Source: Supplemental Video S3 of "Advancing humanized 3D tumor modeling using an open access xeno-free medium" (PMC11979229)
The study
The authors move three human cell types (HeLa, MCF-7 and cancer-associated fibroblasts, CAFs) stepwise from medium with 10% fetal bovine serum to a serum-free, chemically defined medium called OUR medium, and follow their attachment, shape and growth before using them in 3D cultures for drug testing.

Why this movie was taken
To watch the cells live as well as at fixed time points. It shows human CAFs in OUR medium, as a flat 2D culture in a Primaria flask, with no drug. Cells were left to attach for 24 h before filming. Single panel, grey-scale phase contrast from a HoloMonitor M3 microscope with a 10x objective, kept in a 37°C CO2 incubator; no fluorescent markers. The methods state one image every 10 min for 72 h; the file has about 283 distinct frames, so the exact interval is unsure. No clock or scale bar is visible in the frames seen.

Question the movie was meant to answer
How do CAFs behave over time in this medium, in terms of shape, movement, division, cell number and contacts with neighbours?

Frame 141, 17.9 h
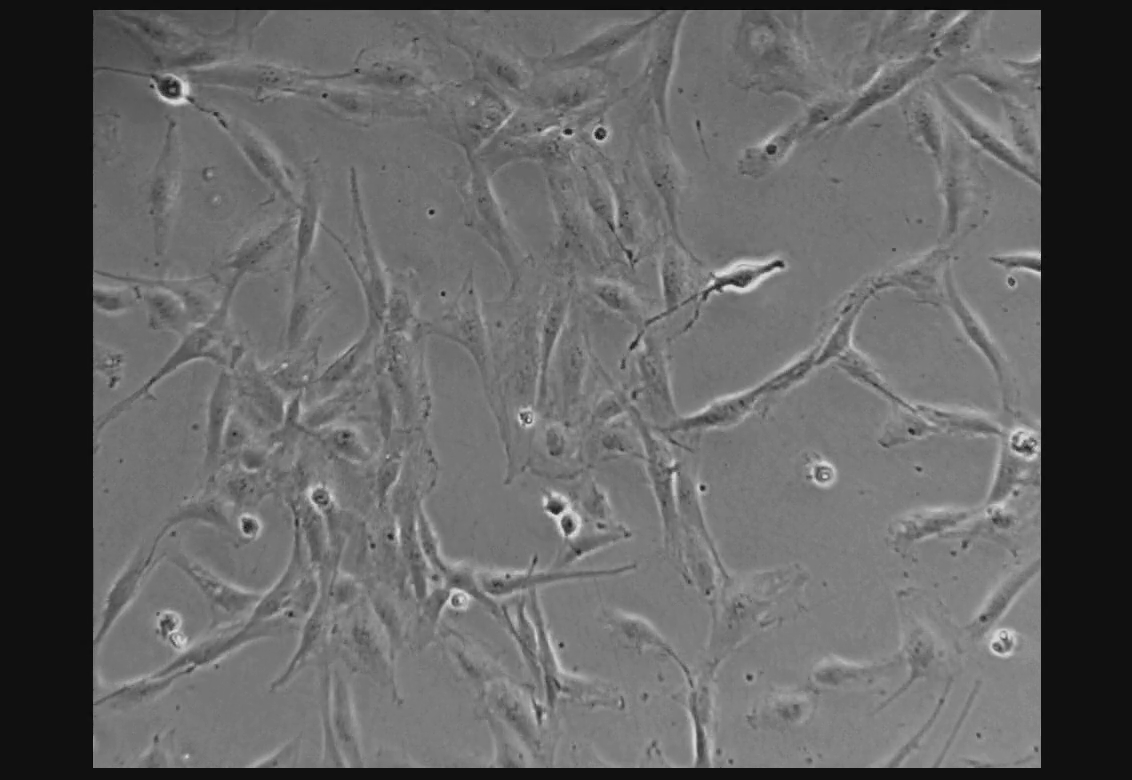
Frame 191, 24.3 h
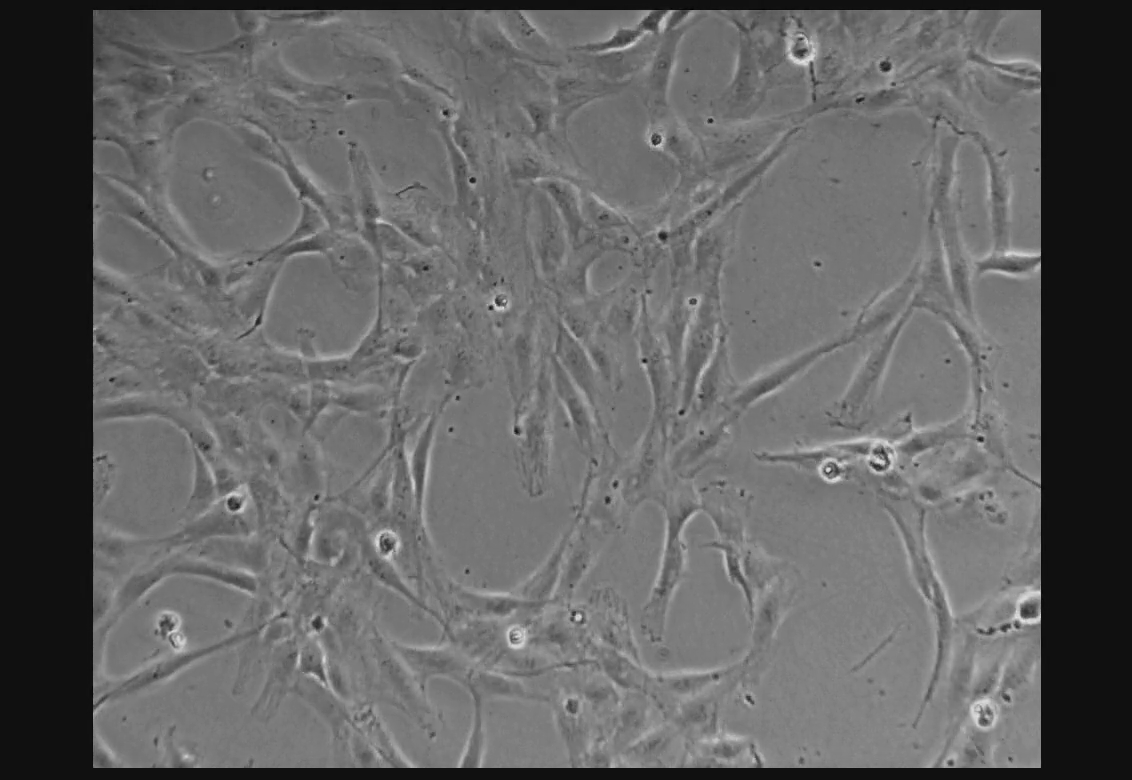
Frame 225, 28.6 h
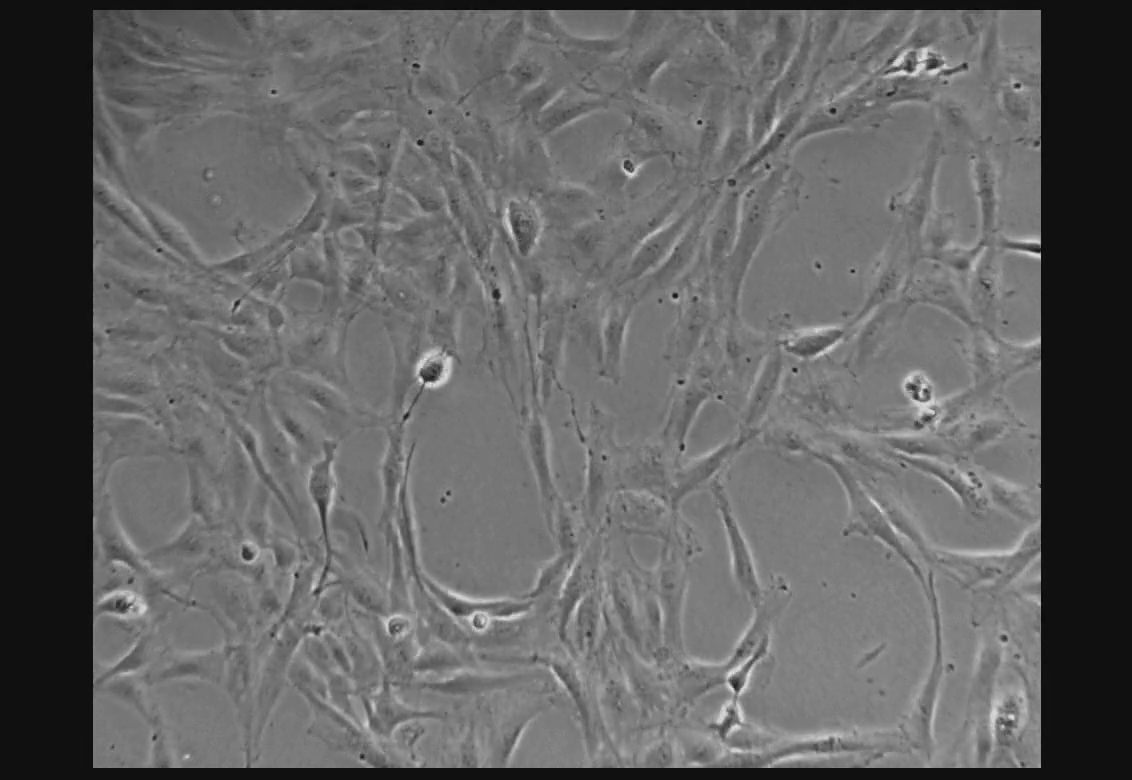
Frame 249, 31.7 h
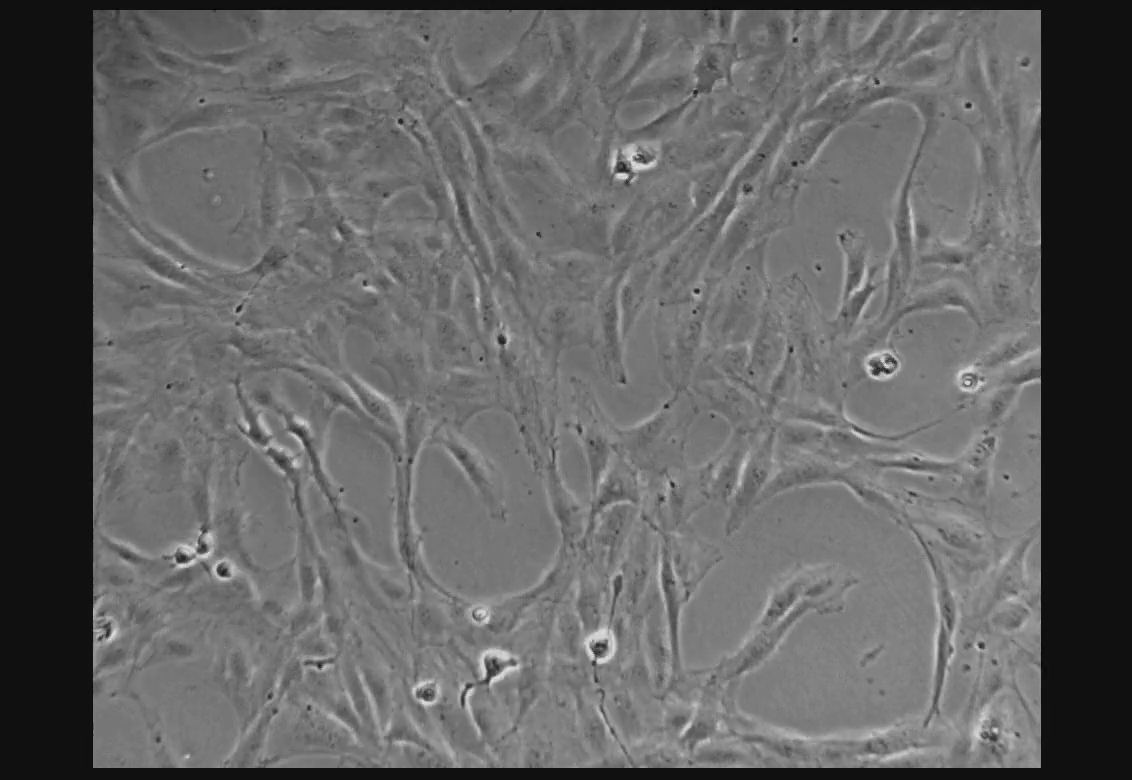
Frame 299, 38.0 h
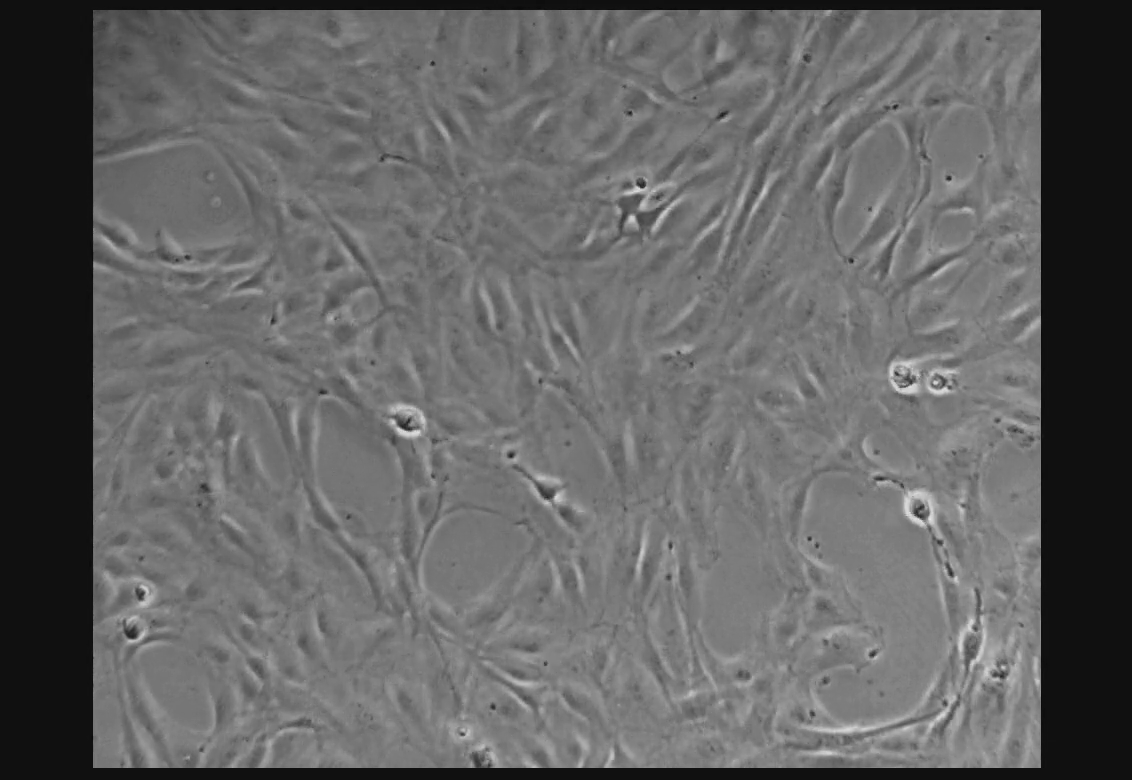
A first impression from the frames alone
A cell tail seems to leave a rod of itself on the plastic, which stays fixed for about 10 h. Seen: at 22.6 h a spread cell on the gap border trails a long, straight, thin process into the gap. By 24.3 h the cell no longer reaches there, but a short straight rod lies at the same position and angle as the former tail. It stays there through 34.9 h, looking shorter with time, while the surrounding cells move. It is no longer visible at 37.0 h, when the tongue of cells has spread over that part of the gap. Known: migrating fibroblasts can rip tails and leave retraction fibres and membrane remnants. Inference: this is a shed tail or fibre, possibly matrix-coated, that a later cell may cover or take up. Such deposits could also be the hidden tracks that keep cells on used paths. The notes do not describe it.

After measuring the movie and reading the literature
A snapped-off cell tail shrinks, then gets captured
In one case, a fibroblast's long tail broke off and stayed on the plastic for about 13 hours, shrinking from both ends into a short, denser bar, until a passing cell reached it and it was gathered into a compact dot at that cell's edge.

Three tests that the stronger claims need are missing or came out badly. No membrane, actin or matrix label exists, so content, active force and uptake are untested. The only second event, in Video2, is confounded by touching cells. And the optical signal is not conserved as the rod shrinks.

What is seen is one event in one CAF movie. Crawling cells must let go at the back; here a fibroblast does not fully manage to. Its rear narrows to a long process while the body moves up and right, the link thins, and between frames 180 and 182 a gap opens. Nothing lay at that spot before the tail did, so the first reader's central observation is right.

The rod shortens from about 80 to 30 pixels with both ends moving inward, while two debris dots beside it stay fixed to a quarter of a pixel. The shortening appears at 12 of 12 threshold settings, but its time constant ranges from 2.1 to 5.1 h. The centre more than doubles in darkness and the rod thickens modestly, which suggests that material is drawn together. Against that, summed darkness falls 20-28%, and the sum including the halo falls 70%. Phase contrast does not measure mass, so some loss is possible. Active contraction and slow elastic recoil cannot be told apart.

The bar then stays unchanged for hours. At frames 285-286 a cell front touches it, and within about eight frames a compact dark body replaces it and moves with that cell. 'No longer visible' is therefore capture and compaction. Whether it was swallowed is unclear: it keeps a halo at the cell edge, and the cell's own ruffles make similar dark spots.

In Video2 a process is also cut off as its cell rounds up, so severing is seen twice in three movies. But that piece did not shorten in the two frames when it lay farthest from other cells, shortened and later lengthened around contacts, and lay free again afterwards. It supports severing, not self-driven contraction or uptake. Video1 gave no clear case in a coarse search.

The first reader's retraction-fibre reading fits poorly with published CAF tracks, which are branched and stable for days. The steering idea is untested.

The source paper does not report it in the passages found or in Figures 2, 3 and 4. The nearest paper opened describes blebbisomes, left attached during retraction and severed, in fibroblasts among other cells. What remains new is the slow shortening curve and compaction on contact, from a single event.

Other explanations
1. Floating debris or fibre: excluded; continuous with the cell tail, and fixed beside static dots. Under 2%.
2. Retraction fibre or membrane/matrix track, the first reader's wording: left by a moving cell and fixed, but it is solitary, unbranched and shrinks, whereas published CAF tracks are branched and stable for days. 10%. My only in-movie comparator, a thinner remnant near x 671, y 434, stayed visible for roughly 30 frames before a cell arrived and its automated length merged with a kinked neighbour, so it is weak evidence.
3. Passive erosion: the falling summed signal fits it; the darkening centre and stable plateau do not. 15-20%, or a partial contribution.
4. Elastic recoil limited by slow adhesion release, without motors: not excluded, and fits the exponential-like course as well as active contraction does.
5. Focus or display artefact: no large frame-to-frame jump from frame 13 to 554, nearby dots steady. Unlikely.
6. Guidance track for later cells: untested. One front reached it, and it had been advancing into the gap since about frame 250.

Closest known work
PMC11906356 (opened by passages), nearest: blebbisomes form in a single retraction event in which part of the cell stays attached, joined by a nanotube that is then severed; reported in human colon fibroblasts, mouse embryonic fibroblasts and cancer cells. Same: a part left attached, thread severed, nucleus-free body (here inferred). Differs: theirs bleb and move; this rod is smooth, fixed and shortens over hours.
PMC10431708 (opened by passages): CAF membrane tracks, stable for days and taken up by cancer cells. Differs: thin, branched, not seen to shrink.
PMC12540046 (opened for keywords, no match). PMC11473597, migrasome review (abstract only). PMC11042361, fragments shed by tumour cells in capillary-sized channels (abstract only).
Rear-end ripping and anucleate fragments are long known (from memory, not tested).
Left as new: the hours-long shortening curve and the compaction on contact, from one event.

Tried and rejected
Independent contraction in Video2: rejected after the contact check, since shortening and re-extension coincide with touching cells. Re-extension as proof of a working cytoskeleton: withdrawn for the same reason. A tight 2.9 h time constant: replaced by 2.1-5.1 h across settings. Straight-axis kymograph lengths: failed. Automated searches: the first lost this rod after frame 196 so its negatives do not count; the second found it as the longest track with no comparable shortening object among the candidates viewed in the CAF movie, but timed out before the siblings; the siblings were scanned coarsely and most tracks not viewed, so rarity is not established. Candidate at x 164, y 66: no comparable contraction. Tail near the right edge at 133-163: its cell lay below the field. Engulfment: not accepted as shown.

